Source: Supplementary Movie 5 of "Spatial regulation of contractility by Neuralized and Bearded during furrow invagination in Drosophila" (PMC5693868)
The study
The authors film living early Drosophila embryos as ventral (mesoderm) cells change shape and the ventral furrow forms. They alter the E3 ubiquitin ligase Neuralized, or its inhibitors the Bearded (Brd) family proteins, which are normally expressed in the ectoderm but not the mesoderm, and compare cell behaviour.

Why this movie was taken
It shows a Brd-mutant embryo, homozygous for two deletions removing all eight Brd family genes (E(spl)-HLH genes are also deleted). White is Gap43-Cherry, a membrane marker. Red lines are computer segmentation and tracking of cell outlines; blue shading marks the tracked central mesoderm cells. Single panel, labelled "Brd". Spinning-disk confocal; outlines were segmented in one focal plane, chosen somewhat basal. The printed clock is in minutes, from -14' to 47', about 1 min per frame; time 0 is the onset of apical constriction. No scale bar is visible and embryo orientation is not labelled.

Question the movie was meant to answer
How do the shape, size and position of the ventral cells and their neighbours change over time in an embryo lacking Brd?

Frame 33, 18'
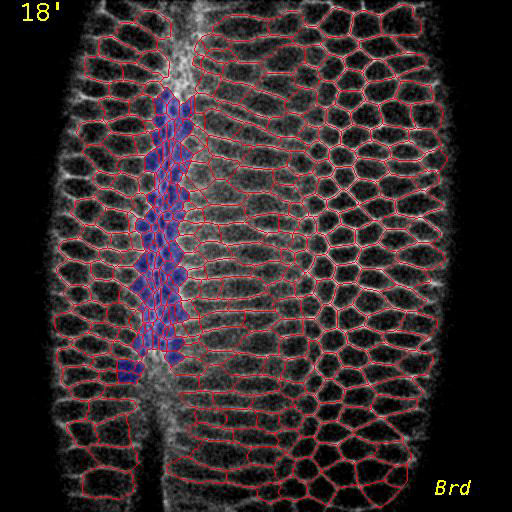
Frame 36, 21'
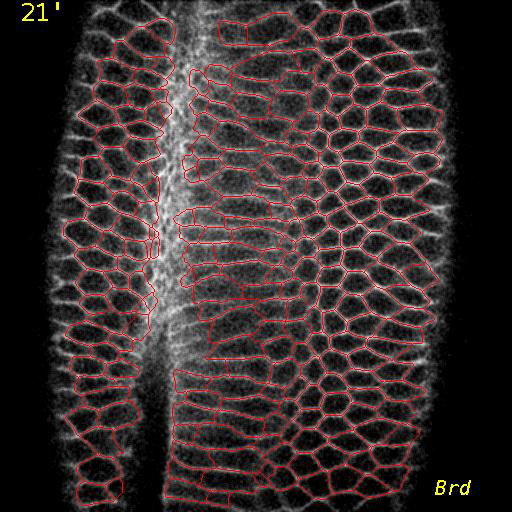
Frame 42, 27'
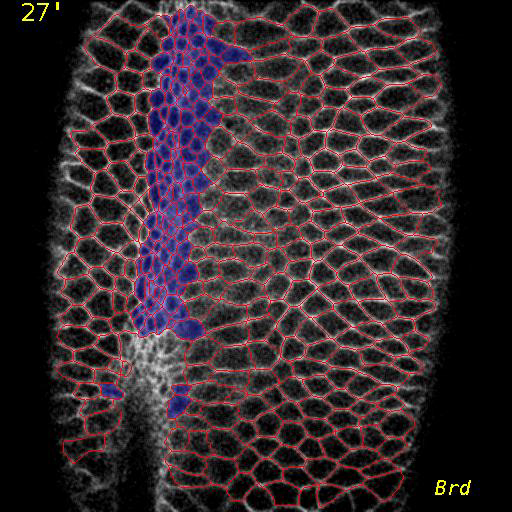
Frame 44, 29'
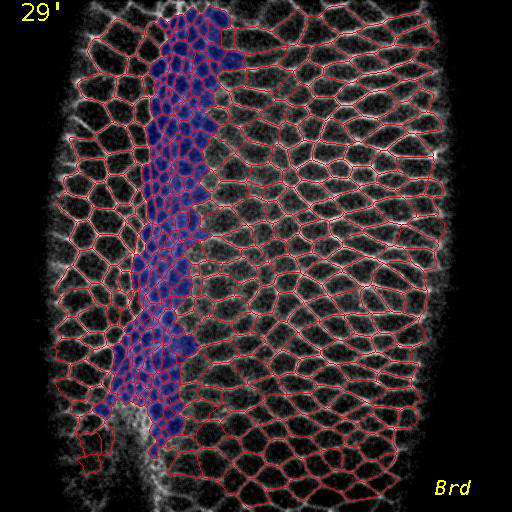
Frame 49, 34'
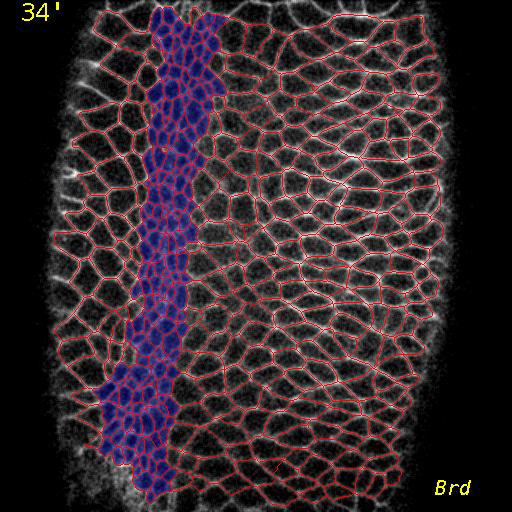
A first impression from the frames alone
Neighbouring rows shorten from both sides while the mesoderm widens and the flank still advances: recoil, squeezing or active contraction?. The furrow opens without the flank springing back. The cells between, drawn out across the embryo at 18-21', become rounder by 27-29' while the flank moves inward and the midline moves outward. My notes read this as released stretch plus squeezing. Active shortening of these rows, probably lateral mesoderm, would explain both movements with one motor: it would drag the central mesoderm back out and the ectoderm in. That would place the unfolding force closer to the midline than the ectoderm.

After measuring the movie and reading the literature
Only the cells nearest the reopening furrow narrow
As the furrow of one Bearded-mutant fly embryo reopens, the row of cells just beside it narrows while the next row first widens and the whole measured flank slides inward; whether these cells pull actively could not be tested, but the available myosin signal does not rise before they start to narrow.

The decisive tests, laser cuts and volume segmentation, cannot be run on these files, so the cause is untested. What follows is one embryo and one flank.

In this Brd mutant the ventral furrow forms and reopens. The first reader saw the cells beside the mesoderm become round while the flank came in and the mesoderm widened, and proposed active shortening of those cells as one motor.

The narrowing is real but local. The row nearest the blue cells (16-18 cells) falls from 48 to 20 px across the embryo between 20' and 29', at nearly constant length along the body; ranking cells at 18' instead gives the same (11 of 12 followed). The next row first widens, 23 to 35 px by 26'. Both inferred edges of the nearest row move inward. Its section area falls by two-thirds, so contraction and a change of sectioned depth cannot be separated.

The widening of the mesoderm is less secure. Blue width goes from 39 to 55 px across the untracked interval and is then flat. Of 15 right-border blue cells at 29', 9 could be traced to 5', and all 9 were outside the original mask; all 12 traced border cells of 18' stayed inside it. The re-tracked mask thus includes former neighbours.

The Brd panel of Movie 8 is the same embryo, so MyoII can be read in the same cells, though the depth shown is not established. The nearest row narrows from 48 to 39 px at 20-22' with flat MyoII. Against my reading, its MyoII then rises more than in rows 2 and 3, and in Movie 7 MyoII near the furrow is the highest of the flank and stays up in Brd while it falls in wild type. Scatter from the mesoderm is possible but untested.

Rows beside the midline also lose elongation without unfolding in 2 of 2 controls, wild type and Brd with ectodermal Mbs, though those cells are untracked and may be of another type. Rounding is therefore not a signature of an unfolding motor.

The paper shows that ectoderm-expressed 2xTom>Mbs prevents unfolding in 3 of 3. With the similar inward travel of rows 1, 3 and 6 and the fastest movement in the outer right flank, a force outside these rows is favoured, about 0.6, by inference. The left flank nearly stopped after 22', which this does not explain. What remains new is the row order and the warning about the re-tracked mask.

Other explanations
(a) Active shortening of lateral mesoderm as the common motor: about 0.15. For: area loss, later and larger MyoII rise in row 1, high sustained near-furrow MyoII in Movie 7. Against: narrowing begins before the rise; row 2 widens; row 1's inferred medial edge moves inward; ectoderm-only Mbs rescue 3 of 3.
(b) Passive recoil alone: about 0.1. For: starts at greatest elongation with flat MyoII. Against: row 1 goes past round (W/H 0.95, width 14 at 33'); outer rows advance too.
(c) Mainly a section effect, cells crossing a curved fixed plane: about 0.15. For: width follows position (widest cells stay near x 240-265) and area is not conserved. Against: peak width near x 242 falls 48 (20') to 34 (28'). Needs z-stacks; cannot be run here.
(d) Mask re-seeding: accounts for at least part of the blue widening (9 of 9 traced cells); cannot explain tracked row-1 narrowing.

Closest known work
PMC5693868 (source, opened): nearest. Same embryo, unfolding, ectoderm-contractility explanation. Left as new: row order (nearest row narrows while the next widens) and the changed membership of the re-tracked mask.
PMC9081377 (opened at passages): ectoderm flanking the mesoderm contributes mechanically, with compression, during normal folding; not unfolding.
Seen only as abstract openings in searches: PMC8896829 (acute actomyosin inhibition relaxes mesoderm early in folding), PMC4846315 (embryo-scale mechanics), PMC11081494 (mesoderm pull deforms ectoderm).
Stretch and later rounding of near-furrow cells is ordinary and visible in the wild-type panel.

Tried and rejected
Red-line threshold and grayscale watershed failed; replaced by red-excess watershed. Optical-flow tracers alone underestimated outer-row narrowing, so cell links were used. Movie 7 distances are approximate: the Brd edge finder sat at the panel limit, 328. A check widths are fixed x bins of untracked cells. My earlier wording that rows 4-6 gain MyoII 'without such narrowing' is narrowed: their totals rise 72-80 to 86-89 (20-29'), and rows 5-6 do narrow by about 14-20%, versus 58% in row 1. Laser cuts and volume segmentation, the tests named by the first reader, cannot be run on these files.

